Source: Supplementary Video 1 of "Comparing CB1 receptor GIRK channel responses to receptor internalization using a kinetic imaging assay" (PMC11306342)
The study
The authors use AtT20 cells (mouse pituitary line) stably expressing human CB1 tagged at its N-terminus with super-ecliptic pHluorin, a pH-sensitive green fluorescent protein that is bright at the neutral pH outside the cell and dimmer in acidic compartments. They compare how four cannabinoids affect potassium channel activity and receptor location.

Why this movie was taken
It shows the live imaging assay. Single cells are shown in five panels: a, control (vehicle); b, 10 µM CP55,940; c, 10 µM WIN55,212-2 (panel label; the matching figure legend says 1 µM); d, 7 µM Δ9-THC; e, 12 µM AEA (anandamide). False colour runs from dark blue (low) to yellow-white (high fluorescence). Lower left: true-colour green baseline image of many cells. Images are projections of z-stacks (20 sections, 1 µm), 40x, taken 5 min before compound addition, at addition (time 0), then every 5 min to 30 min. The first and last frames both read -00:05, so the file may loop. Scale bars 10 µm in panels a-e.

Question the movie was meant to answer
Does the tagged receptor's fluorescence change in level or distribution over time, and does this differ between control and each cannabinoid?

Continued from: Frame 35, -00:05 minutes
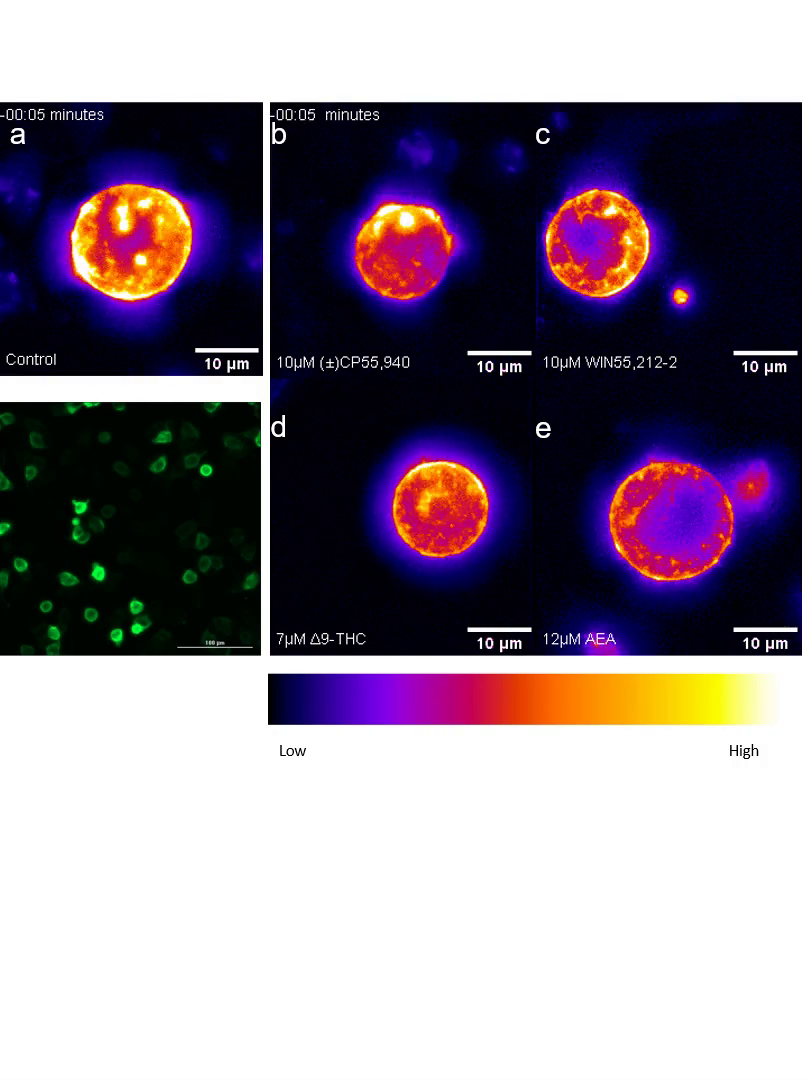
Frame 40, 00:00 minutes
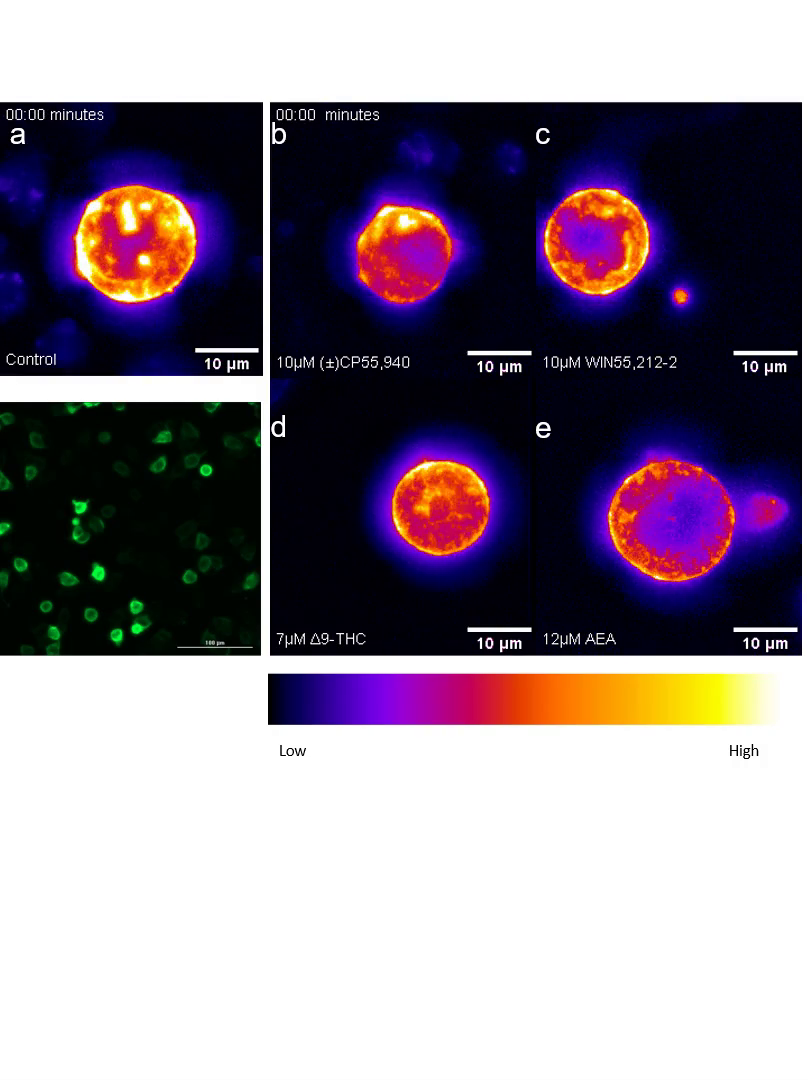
CB1 again sits in the untreated surface pool, because this is the replay of the baseline interval rather than a new response. All five cells keep a strong receptor rim while their internal patches rearrange slightly.

The replay does sharpen one control. The small receptor-bearing body beside the WIN cell already dims and shrinks before agonist has had meaningful time to act, so my earlier suggestion that its receptor internalised cannot explain all of its loss. The WIN cell's own rim does not fade with it, so field-wide bleaching is not evident here; the body probably drifts out of focus or deteriorates, making it a poor reference for the cell. The CP55,940 cell's brightest spot also weakens and its interior dims on one side before treatment, so part of its later change probably reflects ongoing membrane rearrangement. The WIN cell's later rim loss remains the stronger candidate for agonist-driven internalisation.

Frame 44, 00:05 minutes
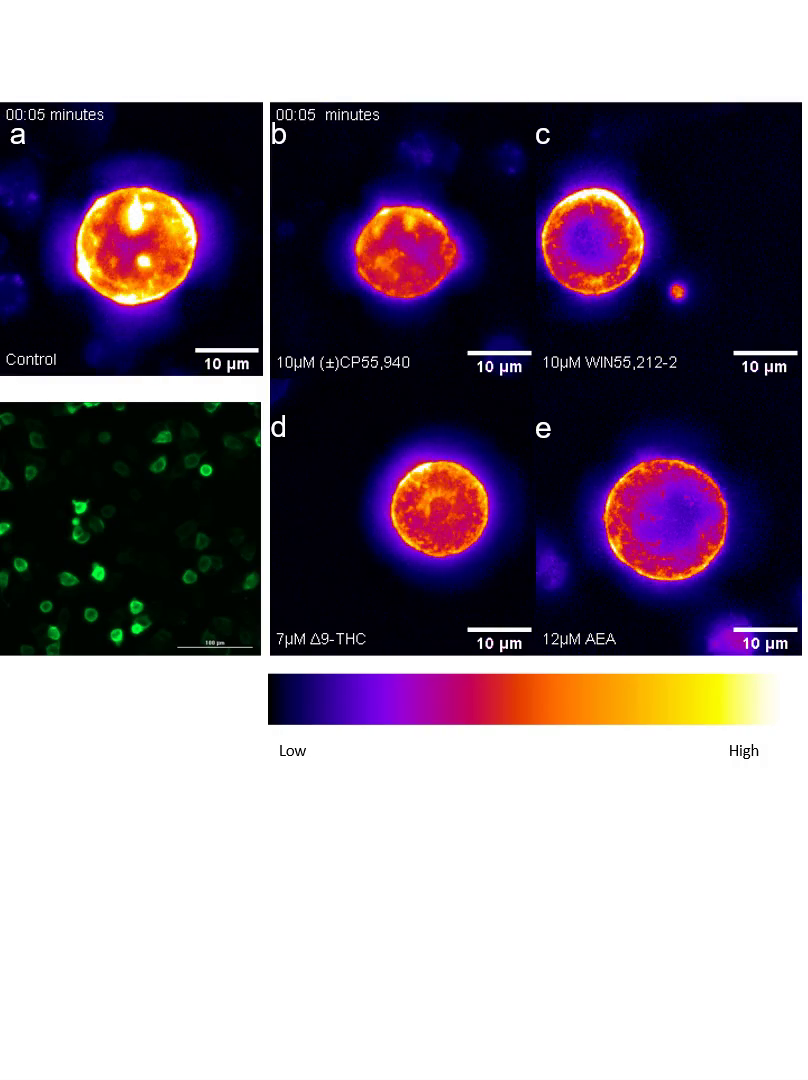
CB1 is still mainly at the surface five minutes after agonist addition, and this replay of the interval shows where each cell changes first. The WIN cell loses its broad inner patches and about a tenth of its total signal. Its rim keeps the same average brightness only because one arc brightens while the opposite side weakens by about a quarter. That lopsided change fits the cell tilting or membrane gathering at one side, with flattening folds removing the inner patches; early endocytosis perhaps contributes. The small body beside this cell dims by about 13%, as much as the cell does, so bleaching or focus change could account for a loss of this size.

The CP55,940 cell broadens, bulges at one side and exchanges one strong patch for several weaker ones, with its cap dimming as the rest brightens slightly, again more like rearrangement than clear net loss. The AEA cell's coarse patches become finer without a change in its total. The vehicle-treated control also reshapes and brightens its main patch, so patch changes alone cannot be assigned to CB1 activation.

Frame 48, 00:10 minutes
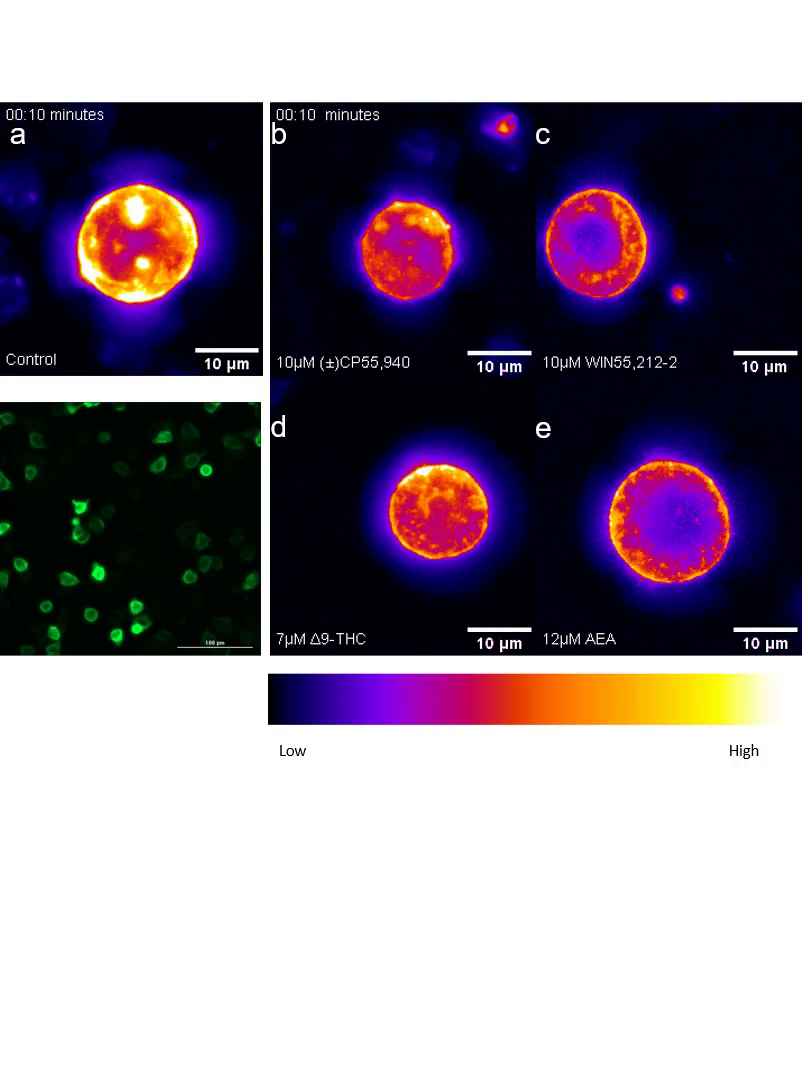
CB1 in the WIN cell begins its clearest net loss in this interval. The rim dims on every side, by about 30% on average, and the cell loses about 15% of its total signal, so the fading of the bright arc is not balanced by gain elsewhere. A patchy crescent remains on one side of the dim, probably nuclear area while the rest of the interior fades; it could be membrane brought into view by a small turn, or new endosomes still near neutral pH. Internalisation fits the rim loss: in HEK cells, WIN clears pHluorin-tagged CB1 from the surface with a time constant of about 14-18 minutes (PMC4227836). Yet the small body beside the cell dims by about the same fraction as the whole cell, so bleaching or focus drift cannot be set aside.

The AEA cell's dim centre widens while patches gather along part of its rim, with no change in total, which is rearrangement. The CP55,940 cell narrows, its spots move to one shoulder and it loses about 5%, while the THC cell's cap brightens. Bodies vanish near the AEA cell and one appears near the CP55,940 cell, so loosely attached material is probably moving. The control keeps its main patches.

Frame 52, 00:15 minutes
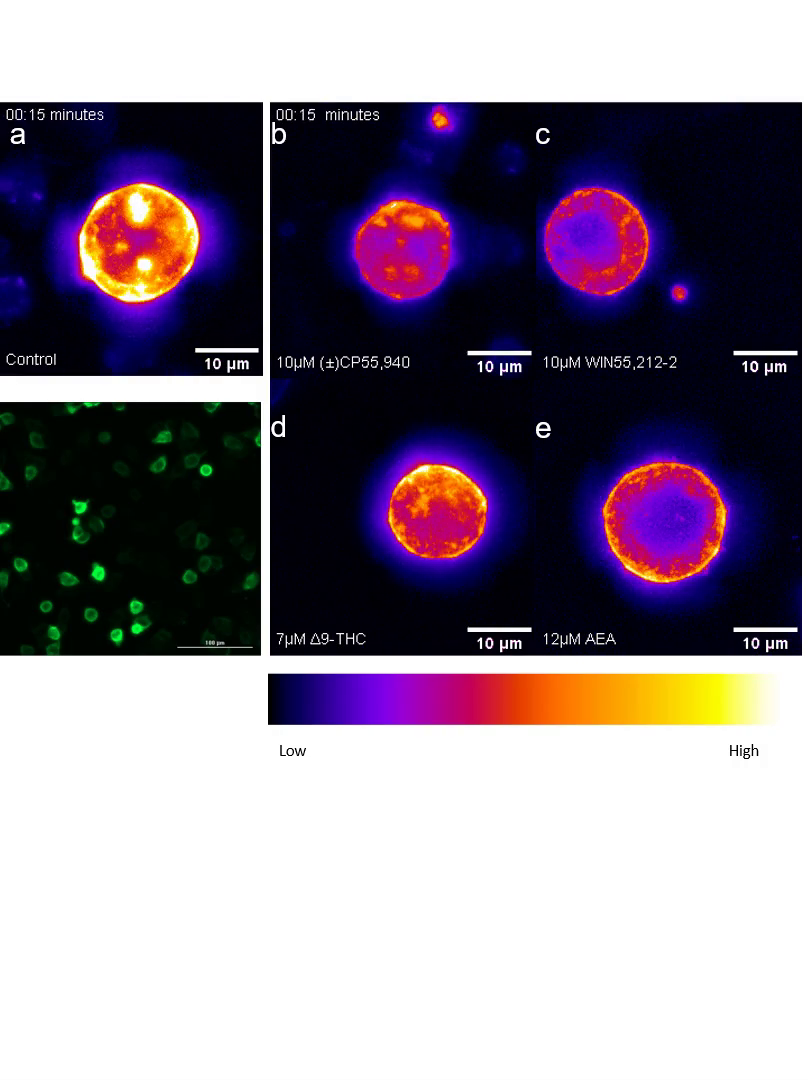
CB1 keeps leaving the bright, neutral-pH pool in the WIN cell, and net loss becomes clear in the CP55,940 cell. In the WIN cell, the rim and the crescent beside the probable nucleus fade together, and the cell loses about 12% of its signal. Turning or local clustering alone should move signal from one place to another, so this joint loss better fits receptor entering acidifying endosomes. The small body beside the cell dims by about 8%, so part of the fall could be shared by the whole field. The nuclear area also shifts slightly toward the rim, so a little rolling may add to the fading on that side.

The CP55,940 cell dims by about 14% through its middle, and along its sides, unmasking a few inner patches. Its cap loses its brightest spots but spreads, falling only slightly overall, probably as folded membrane rearranges while receptor is removed elsewhere.

The THC cell keeps its cap and strengthens part of its rim. The AEA cell's rim also strengthens in places around a persistent dim centre, and the control is nearly unchanged.

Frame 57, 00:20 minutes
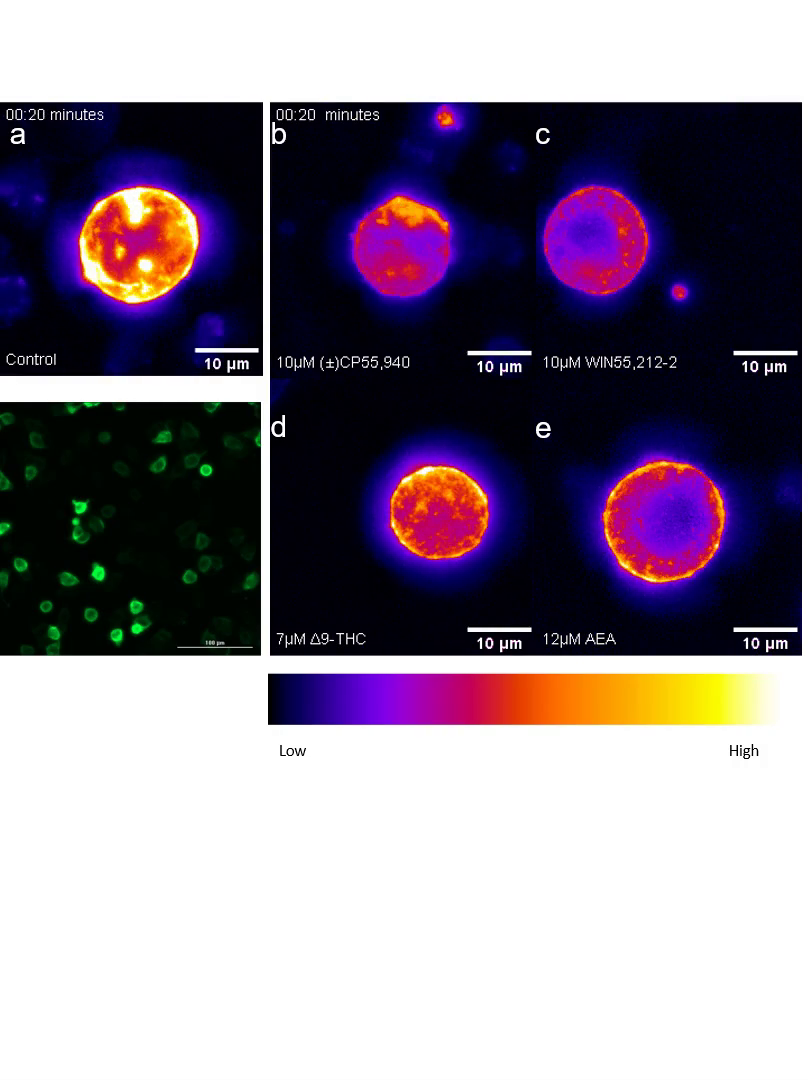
CB1 keeps leaving the bright, neutral-pH pool in the WIN cell, where the rim and the crescent beside the probable nucleus dim together and only fine spots remain. No other part of that cell brightens to match, so movement of membrane within the cell does not explain the loss, and internalisation into acidifying endosomes still fits. The small body beside it dims at nearly the same rate, however, about 8% against 10% for the cell, so this interval alone cannot separate internalisation from bleaching or focus drift.

The CP55,940 cell's middle and lower patches fade just as its cap fuses and bulges into a peak. The cap becomes more compact but barely gains signal overall, so membrane gathering there cannot account for the losses below it; receptor removal, or a field-wide decline, is needed as well.

The THC cell's cap shrinks as patches spread through its interior, which suggests redistribution. The AEA cell's dim centre shifts to one side while its rim stays strong, again supporting nuclear movement or rolling. The control's upper patch joins its rim without drug, showing how mobile these membranes are.

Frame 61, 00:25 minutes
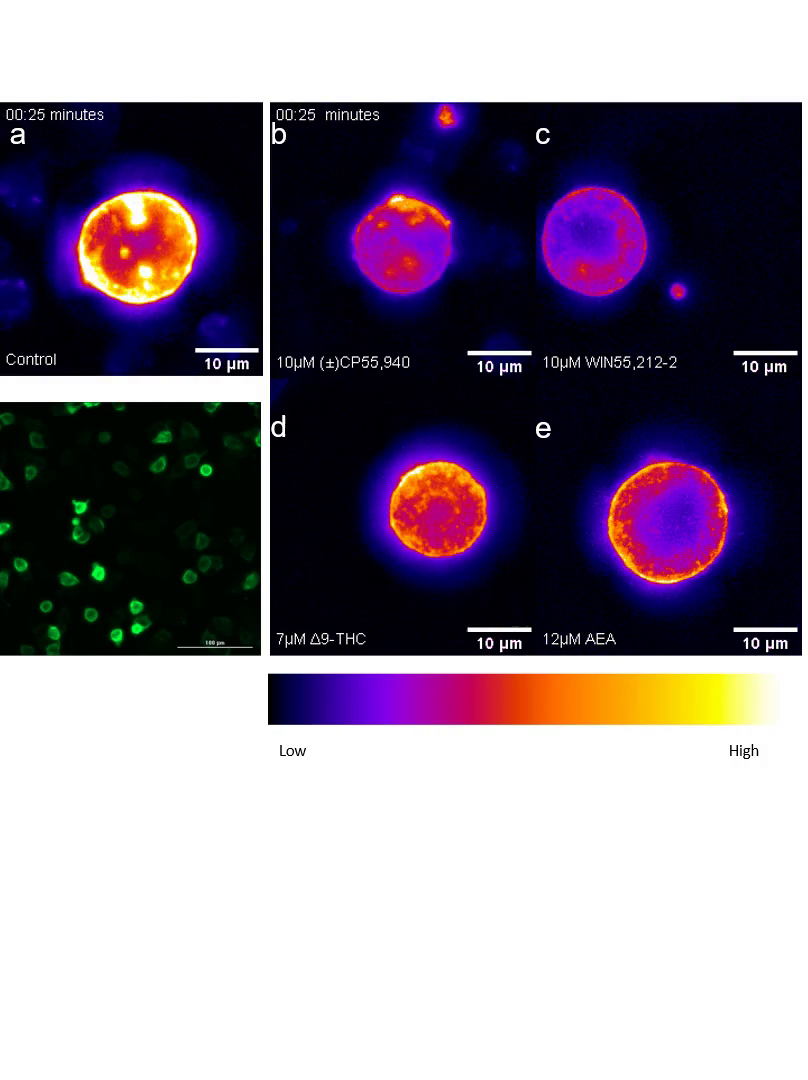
CB1 signal falls further in the WIN cell, by about 11%: the rim thins, and the fine spots beside the probable nucleus give way to a weaker haze with one patch near a pole. Endocytosis and acidification still fit, and the small body beside this cell dims only about half as much in this interval. Focus drift or bleaching may therefore explain part of the loss, but probably not all of it.

The CP55,940 cell's peaked cap collapses into a bright knob and narrow ridge while its lower signal gathers into more compact patches. Folded cortical membrane probably relaxes there, but no region gains what the cap loses, so its receptor signal is still falling overall.

The THC cell's bright arc softens as fine patches spread inside, again suggesting redistribution. In the AEA cell, the dim area spreads toward the side where the rim thins, while the opposite rim stays strong, as tilt or local receptor loss could produce. The control keeps its strong rim and main patches.

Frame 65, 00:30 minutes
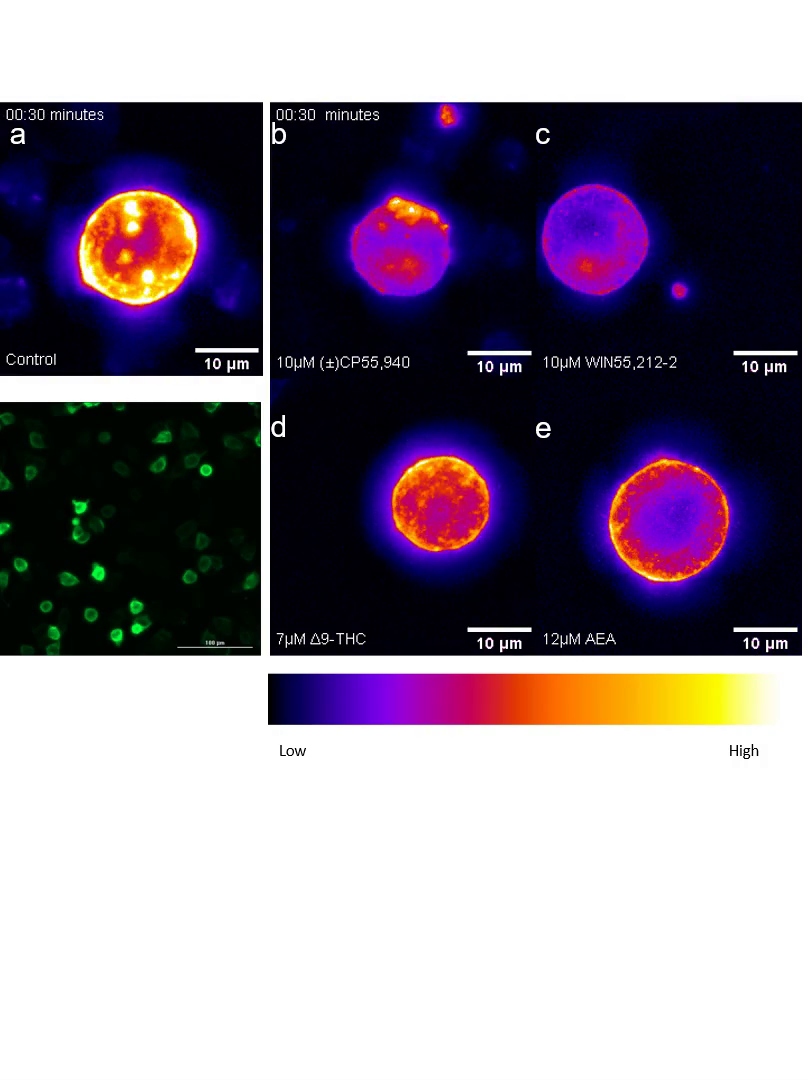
The WIN cell still loses a little bright, neutral-pH CB1 at 30 minutes, but more slowly: its rim thins and breaks up and the haze beside the probable nucleus evens out, leaving one compact patch near the pole. The small body beside it stays about as bright, so focus drift or bleaching need not explain this last step. Slowing could mean that recycling is catching up with endocytosis, or simply that little surface signal remains to lose.

In the CP55,940 cell, the middle dims while the cap widens into a cluster of spots and the lower patches merge, so receptor-bearing membrane is probably gathering toward two poles. The cap's regrowth means that the relaxation I inferred at 25 minutes was temporary at most.

The AEA cell regains patchy signal along its thinned side as the dim centre shifts back, favouring tilt or nuclear movement over local receptor loss. The THC cell keeps its rim, and the control's upper patch splits in two without general dimming.

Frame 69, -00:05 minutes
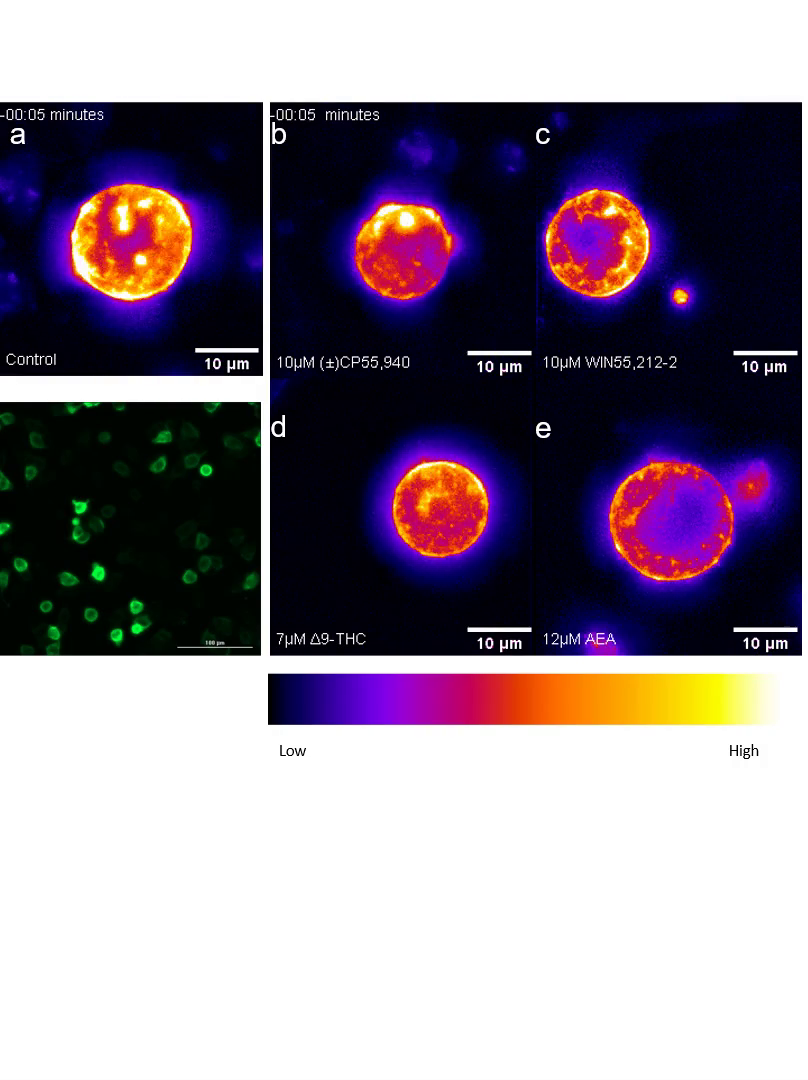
No receptor has come back to the surface: the movie has looped again to the cells before treatment, so only the start-to-end comparison is informative. CB1 in the WIN cell goes from a strong rim and bright patches to a faint outline, yet the cell is slightly larger at the end and its outline stays intact, so shrinkage or rupture is an unlikely cause. The weakened rim also remains thin and sharp, so focus drift probably explains little. The rim loses more than half of its signal and the already dim centre less than a third, as selective loss of bright receptor would produce. Bleaching cannot be excluded, because the nearby body loses about as large a fraction as the cell and began dimming before agonist.

The CP55,940 cell loses receptor signal in its cap as well as below it, about a third overall. The AEA cell ends with a brighter rim and unchanged total. The THC cell ends with a rim close to its baseline and a slightly dimmer interior, and the control stays bright. This example fits agonist-dependent internalisation without proving or ranking it.

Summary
CB1 is a Gi/o-coupled receptor, and its pHluorin tag reports how much of it faces near-neutral pH, mainly at the cell surface. In other systems, sustained agonist leads to receptor phosphorylation, arrestin binding and endocytosis into acidifying compartments, which dims the tag. In HEK cells, WIN clears tagged CB1 from the surface with a time constant of about 14-18 minutes (PMC4227836).

From -00:05 to 00:00, all five cells hold a receptor rim while their inner patches already shift. By 00:05 the WIN cell has lost inner patches, and its rim brightens on one arc while weakening opposite. Its largest drop comes by 00:10, when the whole rim falls by about 30%. It then dims steadily, more slowly by 00:30, to a faint but intact outline with about half its signal. The CP55,940 cell loses cap signal first, then dims clearly through its middle at 00:15, and ends about a third lower. The AEA and control cells rearrange receptor with almost no change in total; the THC cell keeps its rim and fades by about 6%. Internalisation probably explains part of the WIN and CP55,940 losses. Later returns to -00:05 are replays, so no recovery was recorded.

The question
The movie answers this partly. Displayed receptor fluorescence changes in both level and distribution, and the cells differ: from -00:05 to 00:30 the WIN cell changes by about -48%, CP55,940 -33%, THC -6%, AEA +2% and control -2%.

The cause and the drug ranking stay open. There is one cell per condition and patches move without drug. The small body beside the WIN cell loses over half its signal, a quarter of it before agonist, and faint neighbours in the CP55,940 field also fade from before treatment. Bleaching or focus may therefore contribute, and a control cell in another field cannot exclude this; parts of the control also reach the top of the display. The paper's second video plots an average control-subtracted fall of about 14% at 30 minutes with 1 µM WIN and about 5% with the CB1 antagonist SR141716 added. Much of the average effect therefore needs CB1, and the WIN cell here is far from typical of 1 µM. Its dose is uncertain (10 or 1 µM).

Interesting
1. The WIN cell loses inner patches by 00:05, before its whole rim dims at 00:10. Receptor in folds or on the upper and lower membrane may leave first, or the cell may tilt, as the lopsided rim suggests. I am moderately sure of the order in this cell but unsure of the cause. A membrane dye with fast 3D imaging, with and without a dynamin inhibitor, would help separate these.

2. The CP55,940 cell's cap bulges, collapses and spreads from 00:20 to 00:30 with little further loss while its middle keeps dimming, although the cap had already dimmed earlier. Cortical folding could stack or shelter the remaining receptor there. The shape change is clear, but the mechanism is a guess. Imaging actin and a non-internalising membrane protein would test it.

3. The AEA cell's rim is almost a fifth brighter at the end than at -00:05, an increase that starts before agonist, and the THC rim holds. In HEK cells, THC recruits no detectable arrestin to CB1 and AEA much less than WIN (PMC6468047), which would fit weak internalisation; tilt or delivery of receptor could add to the AEA rim. My confidence is low. Surface antibody labelling, acid quenching and ammonium chloride would separate surface from acidified receptor, and a FAAH inhibitor would test whether AEA breakdown limits its effect.

